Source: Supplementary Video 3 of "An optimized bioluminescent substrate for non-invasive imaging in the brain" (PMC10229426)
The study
The authors make and test substrates for NanoLuc-based luciferases in the mouse brain, and use one of them, CFz, to image bioluminescence through intact skin and skull.

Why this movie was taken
It tests a calcium reporter during sensory stimulation. An awake, head-fixed mouse (head shaved, no surgery) expresses Orange CaMBI110, a NanoLuc-based bioluminescent calcium indicator (brighter when calcium rises), in VGAT-positive inhibitory neurons (Vgat-cre driver). CFz was injected retro-orbitally. One hind foot was vibrated for 1 s, followed by 19 s of rest; 20 such cycles were averaged into this one sequence. A companion movie shows mice with Antares, a luciferase without the calcium-sensing module. Left: raw bioluminescence in grayscale. Right: the same view in pseudocolour for fractional change in light, scale -0.3 (blue) to +0.3 (red), with brightness following the luminescence. Acquired at 5 frames per s; the printed clock runs from -2.4 to 12.4 s, with zero presumably at stimulus onset. No scale bar.

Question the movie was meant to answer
Does the light from the calcium reporter change around the foot vibration, and if so when, where and in which direction?

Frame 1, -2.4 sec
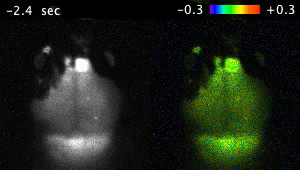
Inhibitory (VGAT-positive) neurons across this awake mouse's brain are making their own light. Each expresses Orange CaMBI110, whose luciferase oxidises CFz delivered by the blood and emits more strongly when calcium binds its sensor domain. Because firing opens voltage-gated calcium channels, light should follow the pooled activity of these GABAergic cells, though substrate supply, oxygen and absorption by haemoglobin also set how much escapes through skull and skin.

The emission fits inhibitory anatomy: it is strong at the front, probably from the olfactory bulbs with their many GABAergic granule cells, moderate over both cortical hemispheres, and strong again at the back, probably from cerebellum, rich in Purkinje cells and inhibitory interneurons. The dim midline probably reflects absorption by the sagittal sinus. The bulbs' unequal brightness may come from uneven expression or overlying tissue, so raw brightness is not a map of firing.

Foot vibration should send signals through the dorsal column pathway and thalamus to the opposite hindlimb somatosensory cortex, where interneurons are recruited alongside excitatory cells. The test is whether their calcium changes there or more widely. Now, 2.4 s before presumed onset, the neurons are at baseline: fractional change scatters near zero pixel by pixel, consistent with photon noise, and no region stands out coherently.

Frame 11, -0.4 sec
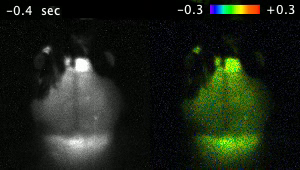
The inhibitory neurons stay at baseline through the two seconds before presumed stimulus onset. Fractional change in CaMBI light remains a fine scatter around zero over the olfactory bulbs, both cortical hemispheres and cerebellum. Averaged over whole cortex it stays within about 1%, marginally higher at the start than in the following second, a shift too small and diffuse to call a response.

Individual interneurons are surely still firing in this awake animal. Because 20 cycles are averaged, spontaneous activity, whisking or shifts in arousal not locked to the vibration would largely cancel. Activity tied to the regular 20 s schedule would survive, so the flat record rules out an anticipatory, cortex-wide calcium rise of more than about 1% in the light; only small or opposing local changes could hide in the noise. Raw emission is also steady, suggesting that CFz supply and blood absorption are not drifting appreciably on this timescale. That gives a usable reference for any change after onset.

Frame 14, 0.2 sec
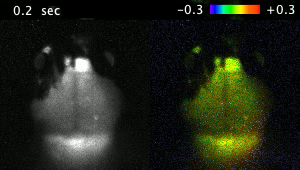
The inhibitory neurons' light shifts upward just after presumed stimulus onset. Cortex is barely above its baseline at 0.0 s (under 2%) and about 5% above it by 0.2 s, with the cerebellar band similar and the olfactory bulbs changing little. The rise is lopsided, clearest along one side of the cerebellum and the adjoining posterolateral cortex, and no discrete hindlimb cortical focus stands out.

Neural timing allows this: foot signals reach thalamus, cortex and cerebellum within tens of milliseconds, so calcium could rise in interneurons or Purkinje cells within one frame. But not all of the rise comes from the brain. The dark field brightens everywhere at once, even far in front of the snout, by an amount worth roughly 2% of cortical brightness. That is probably stray light that comes on with the vibrator, and it accounts for close to half of the cortical gain here and more over dim margins. The posterior rim is therefore suspect. The remaining 2 to 3% across cortex may be an early calcium response, if it grows; the Antares companion, with no calcium sensor, shows less than 1% at this time.

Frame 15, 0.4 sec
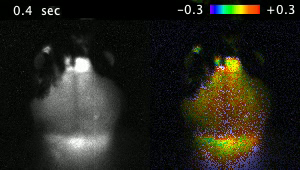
The inhibitory neurons' light now climbs steeply through both cortical hemispheres. Cortex goes from about +0.05 to +0.17 in one 0.2 s frame, strongest around the midline and posterior cortex and weaker laterally. Raw cortical emission brightens too, so the early cortical rise has persisted and grown. A pooled calcium increase in GABAergic interneurons fits, and its bilateral spread suggests recruitment beyond the contralateral hindlimb area, perhaps through startle or arousal: in mice, aversive air puffs and rewards rapidly activate VIP interneurons across cortex (PMC9683790).

Some of the change is movement. One olfactory bulb falls at its centre while tissue just behind it rises sharply, and a strip of gain borders a strip of loss at the front edge of the cerebellum, as when bright structures shift slightly. Light also increases behind the cerebellum, beyond the bright brain emission. Displacement explains these edges better than the broad cortical gain, and the stray light that came on with the vibration is worth only about 2% of cortical brightness. In the Antares companion, cortex stays within about 1% of baseline at this time, so supply and blood absorption are unlikely sources; that mouse had not yet moved, so it does not fully control for movement.

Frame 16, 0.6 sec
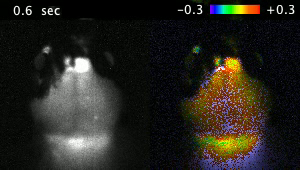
The inhibitory neurons' pooled signal is still building while the foot vibrates. Cortical change rises to about +0.22 across both hemispheres, and many more pixels near the midline and in posterior cortex exceed +0.3. Continued firing, with calcium and CaMBI accumulating over hundreds of milliseconds, would produce this climb. It remains bilateral, with the two medial hindlimb regions within about 3 points of each other.

The wave is not purely cortical. The large olfactory bulb reaches roughly +0.1, although foot input has no direct route there, which favours arousal or a change in sniffing that recruits bulb interneurons too. The bright cerebellar band has stopped near +0.1, so light output is not scaling equally across the brain. Added stray light would raise dim tissue most, yet the dim lateral cortex gains less than the medial cortex, so that alone does not fit. Blood flow responses usually develop over about a second, so they are probably not the main driver yet, and Antares cortex is still flat. Movement still contaminates the edges: gain strengthens behind the small olfactory bulb and spreads behind one side of the cerebellum, probably from a postural shift or body light.

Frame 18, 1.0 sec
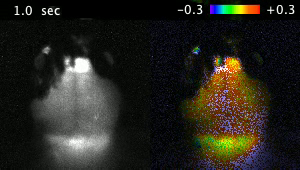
The cortical inhibitory neurons stop climbing and hold a high level as the nominal 1 s vibration ends. Fractional change remains strongly positive in both hemispheres, with above-scale pixels still dense along the midline and in posterior cortex. This plateau fits calcium entry roughly balanced by pumping and buffering during sustained or adapting firing, though slow CaMBI kinetics could also hold the light up. There is still no discrete hindlimb focus.

The cerebellum diverges: its bright band slips back toward baseline, and one lateral edge falls slightly below it. Its Purkinje cells and interneurons may be less active, but motion or greater blood absorption could also lower the light. A brain-wide surge in CFz would not easily produce this split. Light behind the cerebellum also recedes while cortex stays high, which weakens body light as the cortical source. Gain behind the small olfactory bulb spreads toward the large bulb, so displacement probably persists at the front.

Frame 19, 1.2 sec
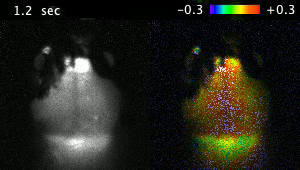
The cortical inhibitory neurons begin to come down from their peak just after the nominal end of vibration. Above-scale pixels thin across both hemispheres and persist mainly along the midline, yet most of the cortex stays clearly above baseline. As foot input stops, interneuron firing probably drops and pumps start clearing calcium. A partial fall within one 0.2 s frame fits that, with remaining calcium, slow CaMBI unbinding or continued arousal holding up the rest.

The steepest loss is in posterolateral cortex on the side where light behind the cerebellum is also fading fast. That shared timing suggests stray body light or posture inflated the gain there, so my last note dismissed this source too broadly; the midline signal is less easily explained that way.

The cerebellar band drifts further toward zero, slightly below it in places, from lower activity, movement or more blood absorption. Gain behind the small olfactory bulb shrinks but remains, as if the displacement is only partly relaxing.

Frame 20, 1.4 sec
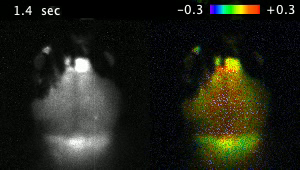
The cortical inhibitory neurons keep coming down, about 0.4 s after the vibration nominally ended. Whole-cortex change falls from about +0.19 to +0.15, above-scale pixels thin sharply along the midline, and lateral cortex drops to only modestly positive, while medial and posterior cortex stay highest. Calcium clearance as interneuron firing falls would produce this fast but incomplete decline. Orange CaMBI110 binds calcium tightly (Kd 110 to 300 nM across the Orange CaMBI series, PMC9270435), so it may trail the cells' real calcium. Blood absorption is a poor explanation for the fall: in the Antares companion, which cannot report calcium, cortical light is rising slightly at this time, so slower supply effects would if anything hide part of the decay.

The cerebellum splits: its midline becomes slightly more positive and its depressed lateral edge moves back toward zero, while its other side and the tissue behind still ease. The changes are small, but they argue against a uniform, brain-wide loss of substrate or gain in absorption.

At the front, both olfactory bulbs and the strip of strong gain behind the small one decline together. Movement settling could shape those edges; the fall across the large bulb's interior looks like part of the same wave. Light beyond the posterolateral cortex also fades further, supporting a transient stray-light or postural contribution there.

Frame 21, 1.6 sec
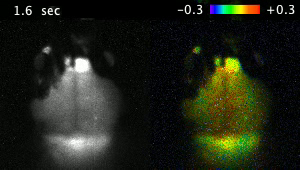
The cortical inhibitory neurons keep returning toward baseline, about 0.6 s after vibration nominally stopped. Above-scale pixels become sparse, lateral cortex falls to +0.02 to +0.04, and medial and posterior cortex remain at about +0.1. Continued calcium extrusion and slow release from CaMBI would give this tail, but not necessarily all of it: in the Antares companion, medial cortex has by now risen to about +0.05 to +0.07 with no calcium sensor. Increased delivery of CFz and oxygen may therefore already underlie much of what is left.

The dark midline over the sagittal sinus is also sharper in the raw light than at 1.4 s, back to its baseline contrast. Head displacement, differing between the averaged cycles, could have blurred this gap and inflated the midline gain, so I earlier trusted the midline too readily. It cannot as easily explain gain spread across both hemispheres.

The cerebellar midline stays mildly positive, while one side has eased back to baseline, so its recovery is not uniform. The strip of gain behind the small bulb weakens again, although the bulbs themselves remain slightly displaced.

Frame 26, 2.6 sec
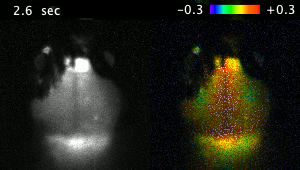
The brain enters a second, slower phase after the calcium-like first wave. The first rise decays until about 1.8 to 2.0 s, when cortex is still about +0.05 and the cerebellum dips slightly below zero. Light then climbs again, most strongly in medial, anterior and posterior cortex, reaching about +0.16 by 2.6 s with no new vibration. The olfactory bulbs and cerebellar midline rise too, suggesting a shared driver.

The Antares companion, without a calcium sensor, makes the same slow climb: about +0.07 in medial cortex at 1.8 s and +0.12 at 2.6 s. So most of this phase needs no calcium change. More CFz or oxygen reaching the luciferase through increased blood flow is the likelier cause; blood flow changes have contributed to sensory responses of other bioluminescent calcium indicators (PMC12791009).

Meanwhile, a patch of lateral cortex in each hemisphere falls to about -0.06, clearest at 2.0 to 2.4 s and shrinking by 2.6 s. Local blood volume could absorb more light there. The same sites in the Antares mouse are slightly positive now, so reduced firing, or a difference between mice, remains possible.

Strong gain also returns behind the small bulb, so the displacement at the front had not simply been settling.

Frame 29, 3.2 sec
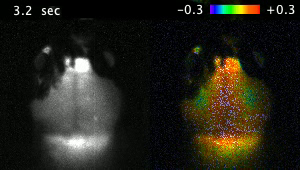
The second wave is now close to brain-wide, more than 2 s after the vibration nominally stopped. Cortex has levelled near +0.18 since about 2.8 s, while both olfactory bulbs reach roughly +0.15, the cerebellum gains from its midline out to its lateral edges, and above-scale pixels spread into posterolateral cortex. Most of the bulb gain arrives by 3.0 s. A foot stimulus has no direct sensory route to the bulbs, so a shared cause seems likely. In the Antares companion, cortex and bulb also stand at about +0.17 and +0.11, so the shared cause need not involve calcium: more CFz and oxygen delivered by increased blood flow fits best.

The lateral cortical patches resist this rise, staying near or below zero in matching places in both hemispheres. They have become clearer again, so the shrinkage I noted at 2.6 s did not last. Local blood absorption or suppressed firing could explain them; their symmetry argues against a one-sided hindlimb response. Antares lateral cortex lags its medial cortex too, at about half the gain, without falling below zero.

Gain between the bulbs, with loss along the large bulb's outer edge, suggests a slight shift there, but not the gain across its interior.

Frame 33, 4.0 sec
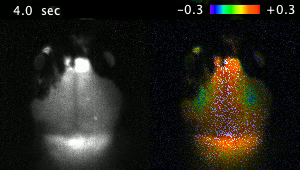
The second wave has reached its ceiling in the cortex and is still rising behind and in front of it. Cortical change holds near +0.18 from about 2.8 to 4.0 s, so the cortex took about 1 s to climb from its trough, against 0.4 to 0.6 s for the first wave. The cerebellum is slower, gaining over some 2 s to about +0.18 across its whole bright band, with the tissue behind it reaching about +0.12. Both olfactory bulbs climb to a similar level, with above-scale pixels between them. This slow, shared rise suits greater delivery of CFz and oxygen to the luciferase better than a hindlimb calcium response. Antares cortex peaks at the same time and size (about +0.16 to +0.20 at 3.6 to 4.0 s), so no calcium sensor is needed.

The paired lateral patches persist and deepen modestly, to about -0.05 in one hemisphere and -0.1 in the other. Strong local hyperaemia could absorb more light there than extra substrate adds; reduced interneuron firing remains possible, since the Antares sites are still positive.

A narrow strip of excess gain sharpens at the midline between cortex and cerebellum. A slight forward shift of the bright cerebellum could produce that edge, but would not by itself explain gains throughout the band and behind it.

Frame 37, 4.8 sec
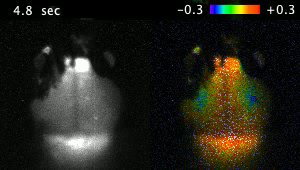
The second wave turns over in the cortex while the cerebellum holds. From about 4.2 s, above-scale pixels thin first in anterior and middle cortex and later in posterior cortex, and medial cortex eases from about +0.19 to +0.14 by 4.8 s. The cerebellar band stays near +0.17 to +0.18, and the bulbs remain strongly positive despite easing behind and between them. Antares cortex turns over at the same moment, from about +0.18 to +0.12, with its cerebellar midline lagging in the same way. Extra CFz and oxygen waning sooner in cortex would do this in both mice; falling interneuron calcium is not needed.

The paired lateral patches do not relax with the wave. They widen and deepen, to about -0.15 at the stronger centre and -0.08 at the other. The matching sites in the Antares mouse, positive until about 4.4 s, now dip just below zero as well. In other studies blood volume can outlast flow, so haemoglobin absorption could persist as the substrate gain fades.

The excess gain along the cortex–cerebellum border fades while the cerebellum stays bright, supporting a small displacement there rather than a separate neural source.

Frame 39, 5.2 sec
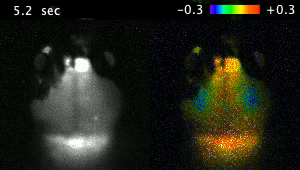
The second wave is now ebbing across the brain, with the bulbs and cerebellum joining the cortical decline. The large olfactory bulb loses gain from its outer side inward, falling to about +0.12 by 5.2 s. The cerebellum eases slightly, to about +0.15, mostly away from its midline, and above-scale pixels thin again in posterior cortex. This near-shared retreat over a few tenths of a second fits waning CFz and oxygen delivery after a blood flow peak, and the Antares companion retreats in step, so a fall in interneuron calcium is not required.

The paired lateral patches grow as everything else falls, and the weaker one deepens until the two nearly match, at about -0.13 and -0.16. They deepen in the Antares mouse too, to about -0.1, so they do not report suppressed interneuron calcium alone. If excess blood there absorbs a steady share of light, the fading shared gain would simply unmask it. The blood could be in cortex or in overlying scalp and temporalis muscle, since the skull and skin are intact. Their bilateral symmetry still argues against a one-sided hindlimb calcium response.

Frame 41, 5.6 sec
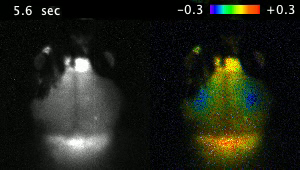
The second wave keeps ebbing across the brain, and fastest in front. Over 0.4 s the large olfactory bulb falls to roughly +0.08, and middle cortex drops to about +0.03, slightly below zero toward the patches. Posterior cortex and the cerebellum remain higher: the cerebellum dims mainly at its lateral edges, while its midline holds near +0.13. If blood delivery drives the wave, extra CFz and oxygen are probably lasting longest at the back, as they also appear to do in the Antares mouse.

The paired lateral patches go on deepening, the stronger to about -0.2 and the other to about -0.14, while weaker loss extends from them toward the midline. They fall along with their surroundings, which is what a fixed absorbing blood volume under a fading shared gain would give; absorption that is itself still growing is also possible. Antares shows matching patches at about -0.13 to -0.16 now, so locally suppressed interneuron calcium is not needed to explain them.

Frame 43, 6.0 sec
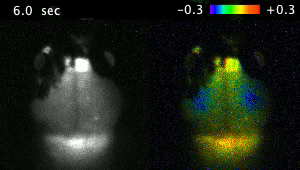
The second wave has nearly drained from the cortex, and the cerebellum now joins the decline more clearly. Medial cortex settles close to zero, posterior cortex loses most of its remaining gain, and the cerebellar band falls from its edges inward, leaving its midline highest at roughly +0.1. The large bulb drops to about +0.04. This front-to-back ebb over a few hundred milliseconds fits extra CFz and oxygen running down at different regional rates, and Antares medial cortex has likewise returned to just below zero while its cerebellar midline stays slightly positive.

The paired lateral patches widen and their centres deepen, to about -0.19 and -0.23. The Antares mouse has patches of almost the same depth (-0.18 and -0.21) in the same places at the same time. Lingering blood volume, unmasked as the shared gain fades, therefore fits better than local suppression of inhibitory neurons, because Antares light does not follow calcium.

The large bulb keeps a strip of gain on its inner edge and loss on its outer edge, so a slight sideways displacement probably persists and makes its edges unreliable.

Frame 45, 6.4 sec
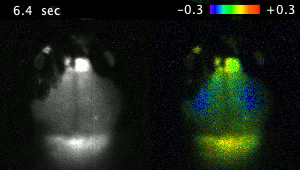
The cortex now passes through baseline and begins to undershoot, while the cerebellum is still coming down from above it. Medial and anterior cortex slip from zero to about -0.05, more beside the patches, and posterior cortex sits close to zero. The cerebellar midline eases to about +0.05, and the large bulb is nearly back at baseline.

The Antares companion undershoots in step, to about -0.05 to -0.07 in medial cortex, so interneurons firing below their resting rate are not needed to explain it. More likely, the extra delivery to cortex has ended while blood volume there remains raised and absorbs light. A waning shared supply could contribute, since every region is still falling together.

The paired patches are near their deepest, at about -0.2 and -0.25, but merge into weaker loss spreading medially, so the deficit is becoming cortex-wide rather than confined to two sites.

The gain on the large bulb's inner edge weakens as the bulb dims, with little change in its position, so head movement is not what lowers the light here.

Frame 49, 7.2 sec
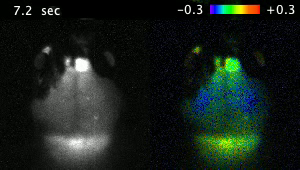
The cortical undershoot broadens while the last of the second wave drains from the bulbs and cerebellum. Loss spreads inward from the paired patches, taking much of middle cortex to roughly -0.1, and posterior cortex slips to about -0.05. The cerebellar midline comes back to zero, its lateral parts fall slightly below, and the large bulb slips to about -0.04.

Because these regions fall together, a shared influence is probably still declining, such as waning CFz and oxygen delivery. The Antares mouse shows the same broad dip, about -0.1 in middle cortex, so it does not depend on interneuron calcium. A modest brain-wide dip in supply on top of regional differences in blood absorption would explain both mice.

The patch centres have just passed their deepest point, at about 6.8 s, and begin to lighten while their surroundings drop, so their contrast is shrinking. The Antares patches turn at nearly the same time. Local blood absorption may be starting to relax there as the wider deficit grows.

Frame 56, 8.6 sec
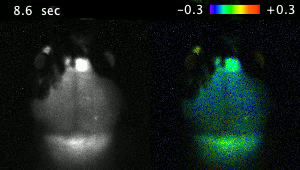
The brain moves from a patchy cortical deficit to a more even, brain-wide one. The paired lateral patches relax from about -0.2 to -0.12 over some 1.4 s and blend into their surroundings, while anterior cortex drifts to about -0.12 and posterior cortex to -0.08. Excess blood there is probably clearing, so less light is absorbed.

The shared signal keeps falling meanwhile. The large olfactory bulb drops to about -0.07, and the cerebellum now sits below baseline everywhere, at about -0.06 on its midline and up to -0.09 at one side. With bulb and cerebellum negative too, a modest brain-wide dip gains support over a purely cortical explanation. Blood flow briefly undershooting, and so delivering less CFz and oxygen, could cause it. The Antares mouse dips similarly, to about -0.1 in cortex and -0.05 in the bulb, though its cerebellum barely does, so a fall in interneuron calcium is not needed for most of it. The opposite trends in patches and surroundings suggest at least two overlapping processes.

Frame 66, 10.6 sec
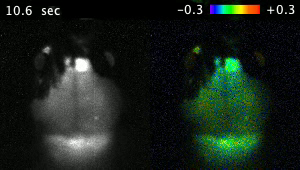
The brain recovers part of the way from its undershoot about 10 s after presumed onset, and the cortex leads. Middle cortex rises from about -0.1 to -0.06, quickest between about 9.0 and 10.0 s. The former lateral patches gain most, from about -0.12 to -0.04, catching up with posterior cortex, which is also near -0.04. Anterior cortex beside the bulbs lags at about -0.08. Excess cortical blood volume is probably clearing, so haemoglobin absorbs less light; in other studies it can return over many seconds. Antares cortex recovers on the same schedule, and its patches too gain most, so returning interneuron calcium is not needed.

The large olfactory bulb stays at about -0.06, and the cerebellum, which reached its low near 9.0 s, rises only slightly, to about -0.05. The smaller rebound there suggests that local absorption is easing faster than the shared deficit. Progressive CFz depletion does not fit, since spent substrate would not let cortex brighten again, but a reduced supply across the brain could persist.

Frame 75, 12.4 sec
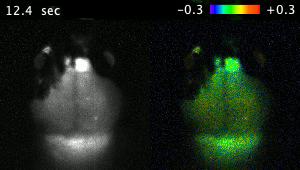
The brain nears the end of its recovery, with inhibitory neuron light slightly below the pre-stimulus level. Anterior cortex, the last cortical region to return, rises to about -0.05 by 12 s, while middle, lateral and posterior cortex settle at about -0.02, and the former patches reach baseline. The cerebellum gains a little, to about -0.03, and the large olfactory bulb drifts to about -0.04. This slow, shared rise suggests a small brain-wide deficit in CFz or oxygen easing after the blood volume cleared.

Across the averaged cycle, light rose quickly and bilaterally in cortex around the vibration, more weakly in bulb and cerebellum, then rose slowly and widely, undershot, and recovered. The Antares companion, which lacks the calcium sensor, shows no fast cortical wave but repeats the slow rise, most of the cortical undershoot and the late paired patches. So the fast wave is the part best assigned to interneuron calcium, and the later phases are best read as blood supply and absorption. One mouse per movie, and earlier movement here than in the Antares mouse, leave some doubt. No discrete hindlimb focus emerged.

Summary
VGAT-positive inhibitory neurons make light as Orange CaMBI110 oxidises blood-delivered CFz, and calcium binding brightens it. Substrate, oxygen, haemoglobin absorption and movement also affect what escapes through skull and skin. Cortical light stayed within about 1% of baseline before onset. It rose in both hemispheres from 0.2 s, held near +0.2 from 0.6 to 1.0 s and fell to about +0.05 by 1.8–2.0 s, as pooled interneuron calcium might. The large bulb and cerebellum rose about half as much, and the cerebellum was falling by 1.0 s.

A slower wave took cortex to about +0.18 from 2.8 to 4.0 s and bulbs and cerebellum to a similar level by 4.0–4.8 s. Paired lateral patches fell below baseline from 2.0 s and reached about -0.2 to -0.25 at 6.4–6.8 s. The deficit spread across cortex, then to bulb and cerebellum, averaging about -0.1 in cortex at 8 s. By 12.4 s the brain was within a few percent of baseline, slightly below it.

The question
Yes. Light rises within 0.2–0.4 s across both cortical hemispheres, most medially and posteriorly, rises again more slowly (2.6–4.8 s), then falls, first in lateral cortex and later widely (6.0–8.6 s). The Antares companion, without a calcium sensor, separates these phases. Its cortex stays within about 1% of baseline at 0.2–0.6 s, and medial cortex gains only 1–4% at 1.0–1.4 s, apart from more over the midline gap. It then shows the same slow rise (+0.16 to +0.20 near 4 s), late patches (about -0.2 near 6.4 s) and cortical undershoot (-0.1 near 8 s). So the first wave is the calcium candidate, and the later phases need no calcium. Two cautions apply. Stray light during the vibration adds about 2% of cortical brightness, close to half of the gain at 0.2 s but little of the peak. This mouse also moved by 0.4 s, earlier than the Antares mouse (about 0.8 s). No discrete contralateral hindlimb focus appears; the two hindlimb regions differ by about 3 points at most.

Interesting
1. The first wave is bilateral and reaches the olfactory bulb (0.6–1.2 s), where the foot has no direct route. It could be interneurons recruited by startle, arousal or movement rather than by touch. I am fairly confident that it is calcium-dependent, less so of the trigger. Pupil and whisker tracking, and vibrating beside the foot without touching it, would test this.

2. The paired lateral patches darken while surrounding tissue brightens (3.2 s) and are deepest at 6.4–6.8 s. The late patches match those in Antares, so blood volume in cortex, scalp or temporalis muscle is likely. Before about 4.4 s only this mouse has patches below zero, which could be suppressed interneurons or a difference between mice. Haemoglobin imaging, a thinned-skull comparison and recordings from identified interneurons would test both.

3. Cortex and cerebellum diverge at 1.0 s, then both rise by 3.2 s. Cerebellar inhibitory neurons may be recruited only briefly. I have low confidence, because posture dims the cerebellar region in Antares as well (1.2–2.6 s). Cerebellar fibre photometry, with motion registration and the body shielded, would test it.

